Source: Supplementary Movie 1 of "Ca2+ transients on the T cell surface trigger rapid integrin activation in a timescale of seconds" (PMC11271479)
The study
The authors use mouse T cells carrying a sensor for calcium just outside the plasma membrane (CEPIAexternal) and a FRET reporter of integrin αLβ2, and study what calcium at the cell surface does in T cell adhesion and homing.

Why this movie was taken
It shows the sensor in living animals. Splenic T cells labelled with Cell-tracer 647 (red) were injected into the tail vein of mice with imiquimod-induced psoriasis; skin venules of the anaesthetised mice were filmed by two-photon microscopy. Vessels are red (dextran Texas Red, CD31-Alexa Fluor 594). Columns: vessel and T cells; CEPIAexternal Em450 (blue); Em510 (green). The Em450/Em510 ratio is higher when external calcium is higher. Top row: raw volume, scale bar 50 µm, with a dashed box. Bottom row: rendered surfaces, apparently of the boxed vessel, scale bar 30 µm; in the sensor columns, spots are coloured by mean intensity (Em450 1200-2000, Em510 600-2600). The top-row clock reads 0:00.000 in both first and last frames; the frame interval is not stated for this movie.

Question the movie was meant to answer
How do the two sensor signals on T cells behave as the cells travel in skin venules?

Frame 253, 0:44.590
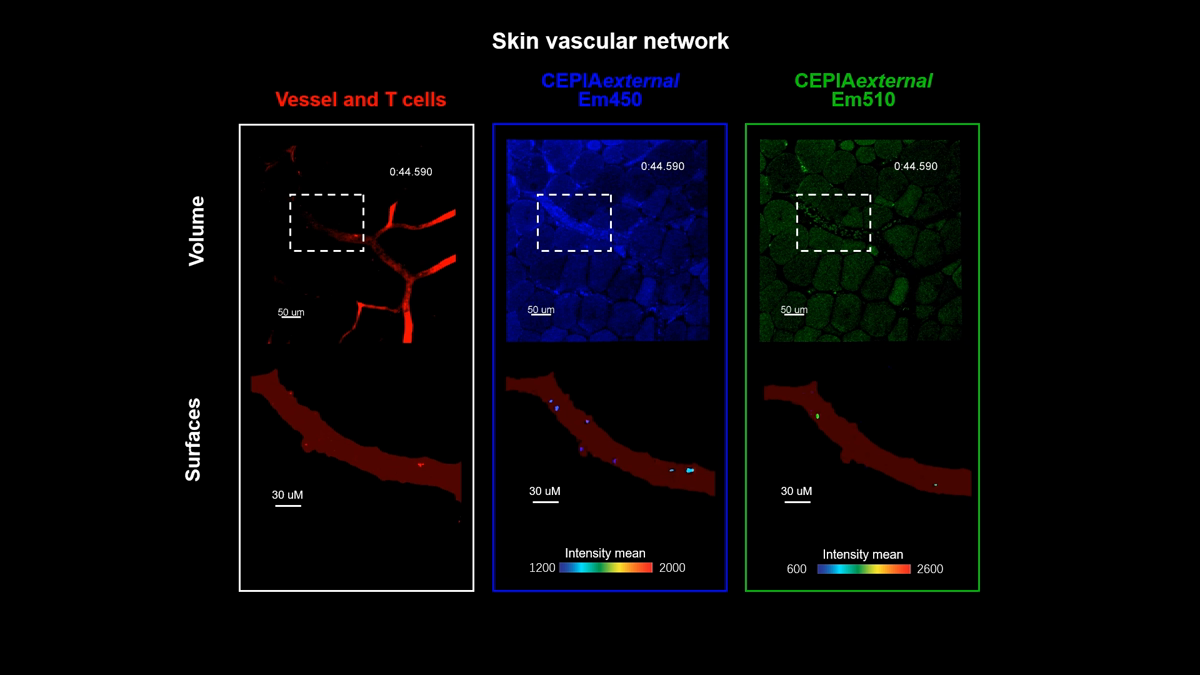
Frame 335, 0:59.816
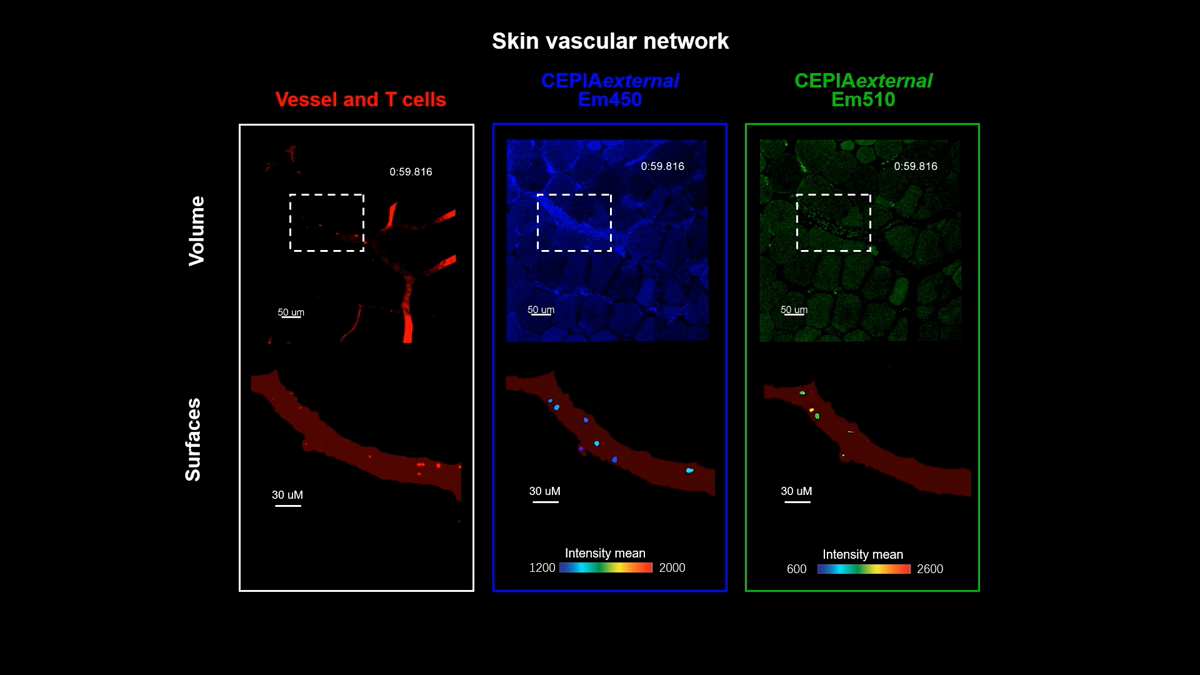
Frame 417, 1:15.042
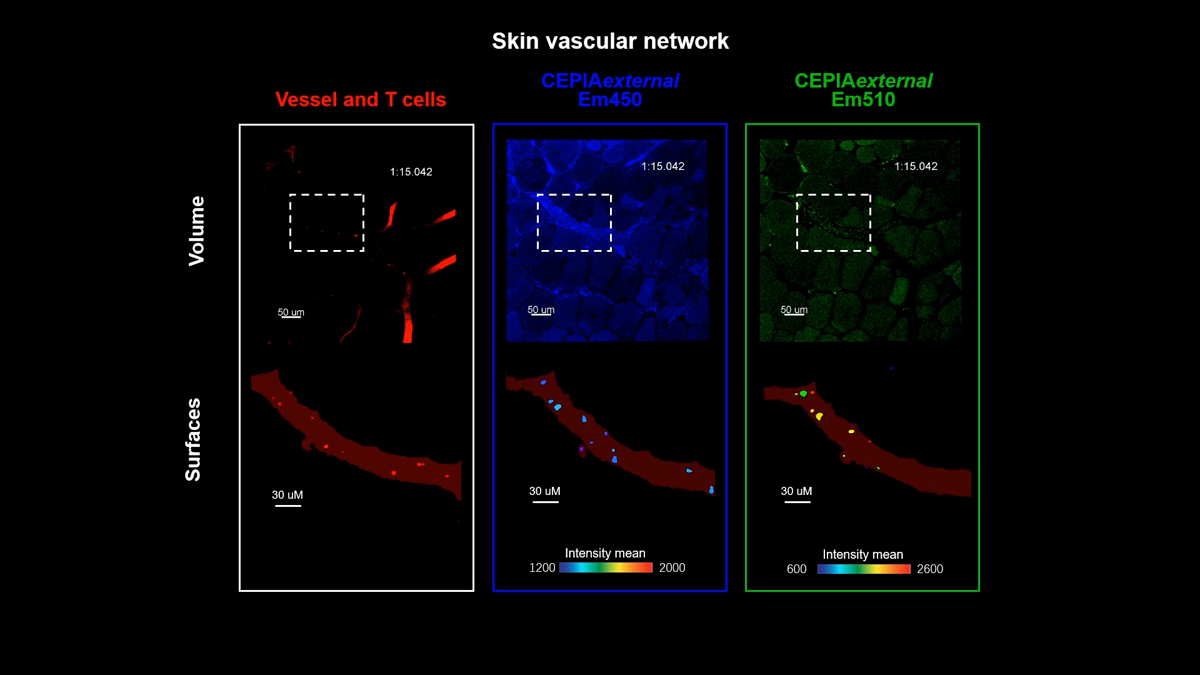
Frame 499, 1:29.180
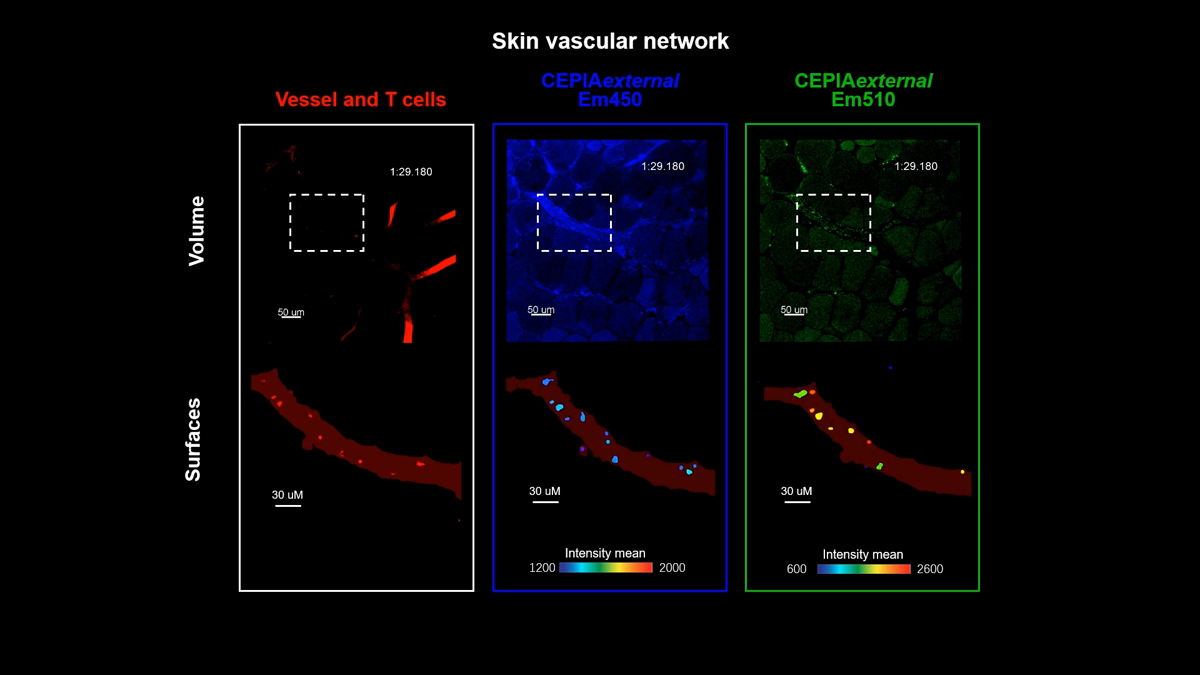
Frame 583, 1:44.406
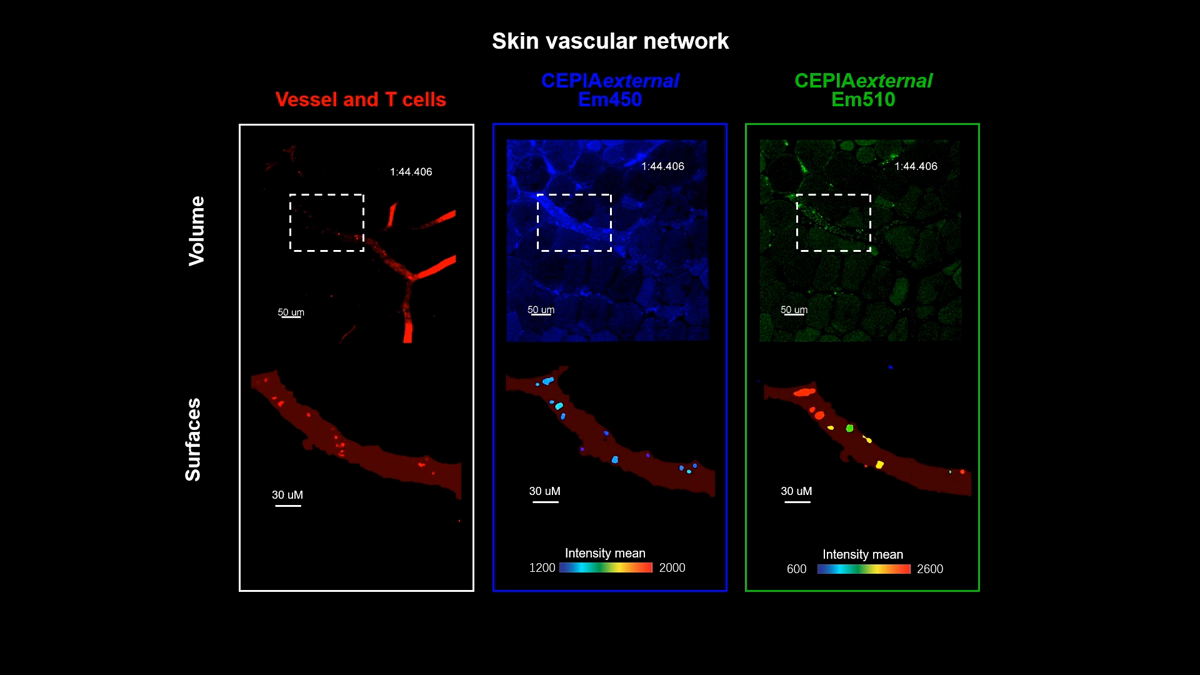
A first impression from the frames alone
The moving edge between bright and dark plasma may act as a built-in flow meter and show flow switching between feeding branches. Seen: from about 0:33 dextran is lost inward while the branches stay bright at the field edge. The bright length in one side branch then extends to the junction by about 1:30 and the trunk refills by 1:44, while another branch stays short; the trunk then drains again. Inference: if the scanned field bleaches plasma, the bright length measures how far fresh plasma travels before bleaching, so changing lengths would report branch-specific flow. Fresh signal entering from the branches agrees with rolling from the junction toward the forked end. Accumulating T cells could raise resistance, or an upstream change could lower flow and promote retention; the movie does not order these.

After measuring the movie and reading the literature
Fading vessel dye tracks slowing blood flow
In one movie the fading and partial refilling of the red vessel dye ran in step with the speed of cells moving in the same vessel, so the dye probably records a slowing of blood flow, and perhaps a switch between feeding branches, over the same two minutes in which T cells stick.

The red plasma dye in this skin network does not simply fade. It is lost from the inside outward, lasts longest where vessels enter the field, and partly returns. Kymographs give each of five inlets its own history. The right-lower branch is full until 38 s, almost dark at 67-69 s and full again by 93 s. The bottom branch shortens later and partly recovers. The upper-right and top branches are shortest at about 91-95 s, when the right-lower branch refills the trunk. A small lower vessel is lost at about 50 s and never returns. Only 1 of 5 inlets refilled fully, and the boxed venule hardly refilled.

Drift or defocus is unlikely: tissue moves 0.3 px or less without a step at these times. Fixed tissue loses half its green signal smoothly, as bleaching would do, but a fixed stain cannot refill.

The test that would settle the mechanism, several laser powers with line-scan velocity, cannot be run here. The best substitute is the speed of bright cells in the same trunk and venule: about 44 um/s early, 21 um/s at 52-90 s, and 35 um/s after 90 s. Over seven non-overlapping windows speed and trunk brightness rank together (0.93, p=0.003). Some results go against a clean meter: two early windows are weak (p=0.050 and 0.455), the first window is too slow for its brightness, and after 105 s brightness falls while speed does not. Branch-by-branch support is two cells in two inlets, read by eye. I therefore hold flow slowing as likely, switching between branches as probable, and bleaching in transit as an untested but best mechanism.

In Movie 3 both vessels show dye fading inward from the edge; the SKF96365 vessel refills in episodes, the control does not. Cell speeds there are too ambiguous to confirm the link.

Why flow changes is unknown. Trunk dimming is under way by 30-45 s, before most lasting red arrests in the venule, but sensor-positive spots begin to rise at 32-43 s, so the order is not settled.

I found no in vivo blood flow measurement in the paper; its legend attributes falling red signal to quenching on adhesion, and Figs 8 and 9 do not plot flow. Reading velocity from bleaching is established in microfluidics (PMC8708141), and leukocyte arrest with restricted venous flow is known (PMC4256476). What remains is a new case of known physics, with a practical caution for this movie: shear was probably changing while arrest and calcium were read.

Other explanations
Focus or tissue drift: shift 0.3 px or less and no step at the events. About 4%.
Systemic dye loss with a display threshold: should dim all branches together without refilling; instead timings differ and B and the trunk refill. A slow decline underneath is possible because saturated edges would hide it. Alone about 4%.
The authors' statement that red falls by quenching on T cell adhesion: may refer to the cell label; it does not explain dark and refilling plasma in branches outside the box. About 2% for the plasma dye.
Cell-rich or undyed blood entering: not excluded for single episodes; does not predict the slower cells. About 5%.
For the cause of slowing (all untested): upstream or systemic change such as anaesthesia or exposed skin at room temperature, about 50%; local plugging, adhesion or photothrombosis, about 35%, favoured by separate abrupt losses of G and E; other 15%. Arrested cells in the box as first cause look less likely, since the trunk dims by 30-45 s and most lasting red arrests appear at about 63-100 s, but sensor spots begin to rise at 32-43 s and vessels outside the field are unseen. Order is therefore not settled.

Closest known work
PMC8708141 (opened by passages): laser-induced fluorescence photobleaching anemometer. Same: faster flow leaves dye less bleached, so brightness reports velocity. Different: calibrated single laser spot in microfluidics. It is the nearest known result.
PMC4256476 (opened by passages): in cerebral malaria, leukocyte arrest in postcapillary venules severely restricts venous flow. Same link of arrest and flow; different disease, method and time scale.
Seen in search listings only, not opened: PMC6048163, PMC9191662, PMC6610068 (two-photon flow measurement) and PMC11021487 (flow redistribution after vessel ablation).
Left as new: only the application, an unplanned field-wide bleach record of branch flow in one T cell homing movie. Searches covered open titles and abstracts only.

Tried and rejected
Competition between branches as a rule: rejected. Frame-to-frame changes of bright length showed no strong anticorrelation (-0.13 to 0.55); opposed changes rest on the episode at about 91-95 s and on A shortening while B lengthens at 67-90 s.
Flow reversal in B: its dark edge moves outward, but the one cell seen there moves inward, so slowing is preferred.
Fig. 8b shows a cell moving left to right at 1:33-1:40 while clear movie tracks go right to left; the panels could not be matched, so this disagreement is unresolved.
Sensor spot counts have a background of about 20 (Em450) and 4 (Em510) at time 0, so only the rise was used.
The backward track at time 0 (-31 um/s) may be mislinking; it is reported as against.
Movie 3 as a second test of speed against brightness: tried, too ambiguous.

